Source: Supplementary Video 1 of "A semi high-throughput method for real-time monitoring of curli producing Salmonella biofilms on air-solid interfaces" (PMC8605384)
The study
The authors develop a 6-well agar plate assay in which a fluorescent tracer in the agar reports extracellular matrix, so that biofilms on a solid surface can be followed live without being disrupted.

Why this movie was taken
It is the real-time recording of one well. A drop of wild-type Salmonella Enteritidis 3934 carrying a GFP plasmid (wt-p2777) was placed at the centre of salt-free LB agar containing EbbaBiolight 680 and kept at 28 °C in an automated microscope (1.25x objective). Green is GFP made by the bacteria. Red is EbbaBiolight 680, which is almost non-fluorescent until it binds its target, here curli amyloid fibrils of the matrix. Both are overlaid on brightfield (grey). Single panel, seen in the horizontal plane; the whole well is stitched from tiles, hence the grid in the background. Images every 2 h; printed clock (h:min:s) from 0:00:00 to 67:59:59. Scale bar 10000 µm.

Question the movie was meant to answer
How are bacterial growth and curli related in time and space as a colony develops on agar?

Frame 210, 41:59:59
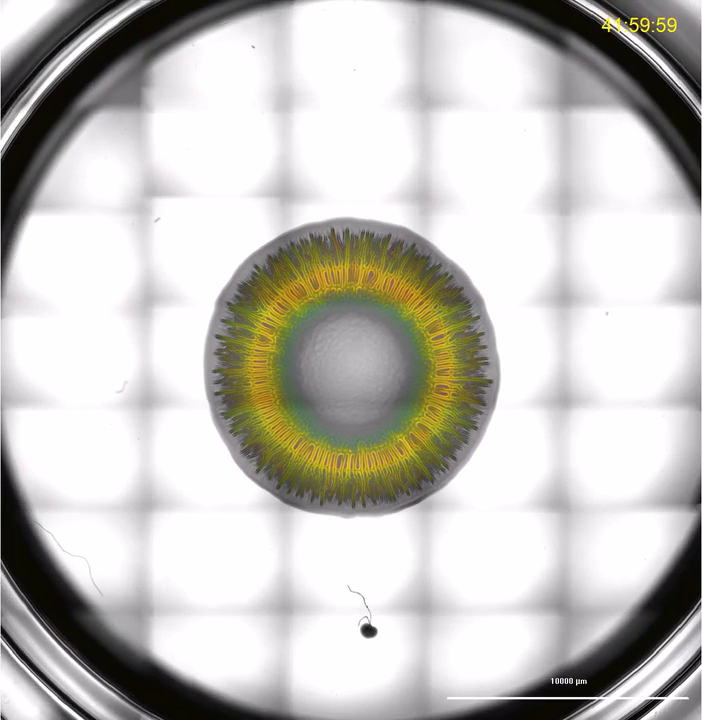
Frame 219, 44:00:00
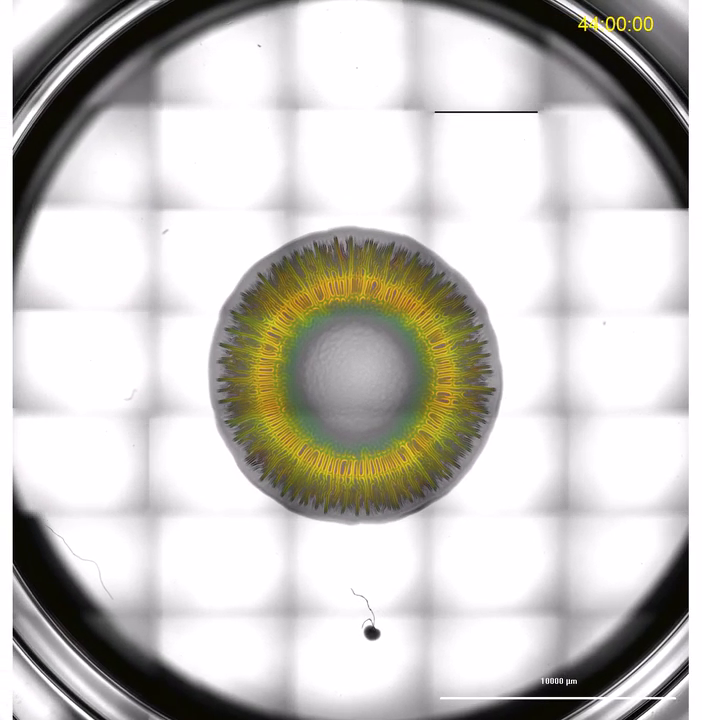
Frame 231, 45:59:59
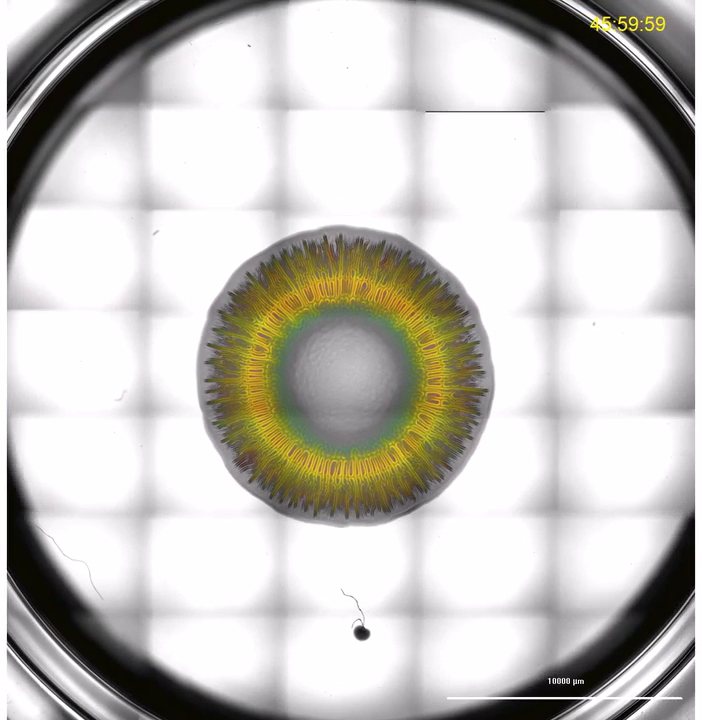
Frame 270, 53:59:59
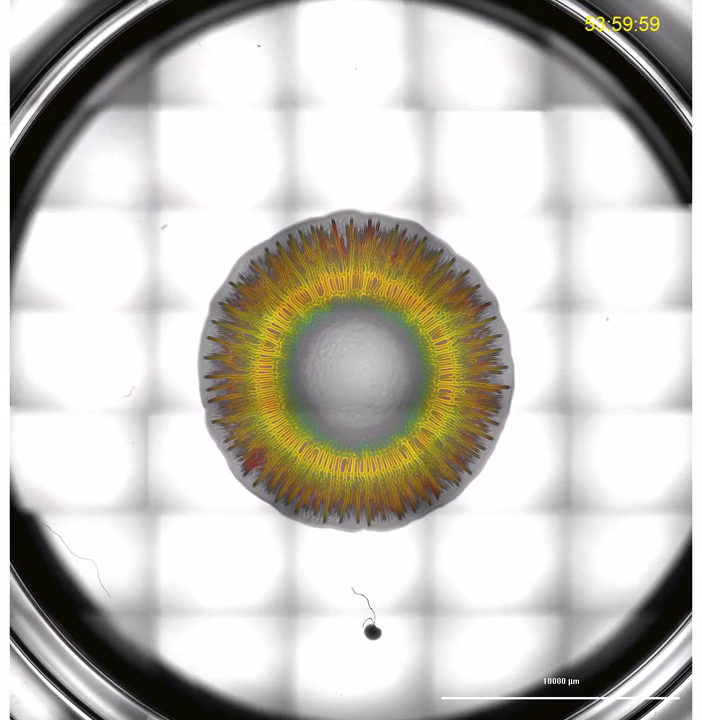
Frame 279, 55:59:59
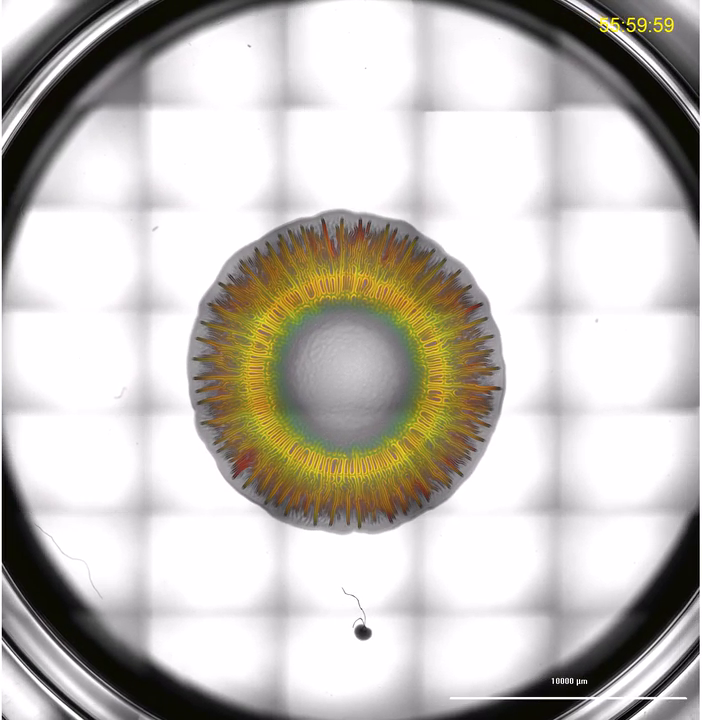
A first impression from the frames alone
Stable, radially elongated GFP-poor and EbbaBiolight-rich patches suggest lineages or locked local states. The frames show patches standing out from about 42-46 h because GFP is low. They hold their place among neighbouring folds to 68 h and later exceed neighbours in EbbaBiolight. Some are narrow streaks along whole folds, as expansion of a lineage at a front would leave. Known: colonies growing from the rim leave radial sectors, and plasmid-borne GFP can be lost. Inference: plasmid-free cells, regulatory variants with more curli, or thin, starved folds. Plasmid loss alone would not obviously raise EbbaBiolight, unless losing the GFP burden or GFP light absorption changes it. The lagging margin beside one cluster suggests a local cost or slower growth.

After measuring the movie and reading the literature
Salmonella colony edge patches lose their green marker
In this one Salmonella colony, about a fifth of the outer folds and one larger patch show little of the green plasmid marker and stay that way; they look redder mainly because green is missing, not because more curli dye is bound, and the authors had already reported the missing green.

What cannot be tested comes first. No cells were picked from this colony, so whether the patches are lineages, and whether the plasmid was lost or mutated, is inferred. There is one movie of one colony, and the ampicillin figure could not be opened.

As the colony spreads, its outer zone turns from green to yellow-orange as the curli tracer joins GFP, while some folds and one south-western cluster turn plain red. The GFP shortage is real. Eleven of 57 fold tips have a low green-to-red ratio at 68 h. All 11 remain in the lowest GFP quartile once brightfield darkness and margin radius are controlled, and 10 or 11 of them are already low at each time checked from 56 h. The SW cluster has the lowest GFP of any same-size window in 15 of 15 images from 40 h. Smaller patches are weaker: four of five followed were not lowest at 40 h, and only three of eight matched windows, at two sites, are clear outliers.

The curli half is not supported. Only 4 of 11 GFP-poor folds have more red than the median of the rest, and the group mean is slightly lower (p=0.14). The test would usually have seen a 10-unit rise but not a 5-unit one. SW red equals its flanks at 68 h, 87.7 against 86.9, after catching up from below. Against this, one northern window is red-rich at the 99th percentile, though its GFP is ordinary. So the red look is mostly yellow minus green. The margin beside SW advanced normally.

The best explanation is heritable loss of the GFP marker at the front, about 75% for the clear sites. The strongest support is in the paper: flat bcsA, csgA and csgD colonies, one of each, show similar dark streaks, so folds, cellulose and curli are not required. In the bcsA colony red looks even across them, by eye. Graded ratios leave room for low plasmid copy number or mixed patches.

The paper already reports this. It describes sporadic lack of GFP at the fringe, finds a similar pattern on ampicillin, proposes persistent plasmid mutations, and omits the rim recording for random GFP loss. Fig. 6A shows the patches in this colony. Drift-made sectors and a dim plasmid-bearing mutant are known in E. coli.

What is left is small: the GFP-poor folds can be followed in time and carry no large EbbaBiolight excess. Rim colour should therefore not be read as bacteria against curli.

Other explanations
1. Curli-overproducing variants (about 3%). Needs excess red: 4 of 11 folds above the median of the rest; SW equal to flanks. Streaks also occur without csgD or csgA.
2. Fold height, thinness or focus as sole cause (about 10% for the clear sites). Brightfield control leaves the deficit in 11 of 11 folds, but only 3 of 8 windows pass z=-2, and the 95 deg window is pale with low red too. It likely contributes to small patches. Brightfield is only a proxy for thickness.
3. Non-genetic local state, such as low plasmid copy number or reduced GFP synthesis (about 12%). Fits graded ratios; not excluded by the movie.
4. Stitching, drift or compression (under 2%). Patches keep their angle while the image shifts and the paper's fluorescence-only panels show red patches at 46 and 60 h.
5. Burden relief or GFP light absorption raising EbbaBiolight: nothing to explain overall; a rise under about 5 units could be missed.

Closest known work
Nearest: PMC8605384 (opened; source), same strain and same colony, phenomenon reported and cause proposed. Left as new: only the time-following of folds and the measured lack of a red excess, in one colony.
PMC5728587 (opened): E. coli expansions leave monoclonal sectors by drift at the front; its "black" strain is a dim mutated descendant of the yellow strain that kept ampicillin resistance. Differs: E. coli, pre-mixed strains, no curli readout reported in the passages read.
PMC6170782 (opened): engineered plasmid segregation marks lineage domains in E. coli colonies.
PMC3070700 (opened): GFP plasmids lost from 15.8-99.9% of labelled Salmonella in about 20 generations without selection; other plasmids, liquid culture.
PMC9262894 (opened): mixed fluorescent plasmids in E. coli colonies; less close.
PMC11305213, PMC9474290 (not opened): later EbbaBiolight biofilm papers.

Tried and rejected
- Red excess in GFP-poor sites: three tests. Flanks, matched windows (3 of 8 clearly positive, 5 negative) and folds with covariates (4 of 11 above median). Thresholds 0.15 to 0.30 all give lower, not higher, red (p 0.07-0.14). Choosing folds by lowest GFP residual gives significantly less red (-6.9 vs +1.8, p=0.01), but green and red residuals share brightness (r=0.70), so this is not evidence of less curli.
- Lagging margin at SW: not found.
- Onset at 42-46 h: SW already lowest at 40 h; not settled for the others.
- Claim that all patches are independent of thickness: withdrawn; 3 of 8 windows pass.
- First matched analysis failed part way; redone.
- Supplementary Fig. 2 image: not available.

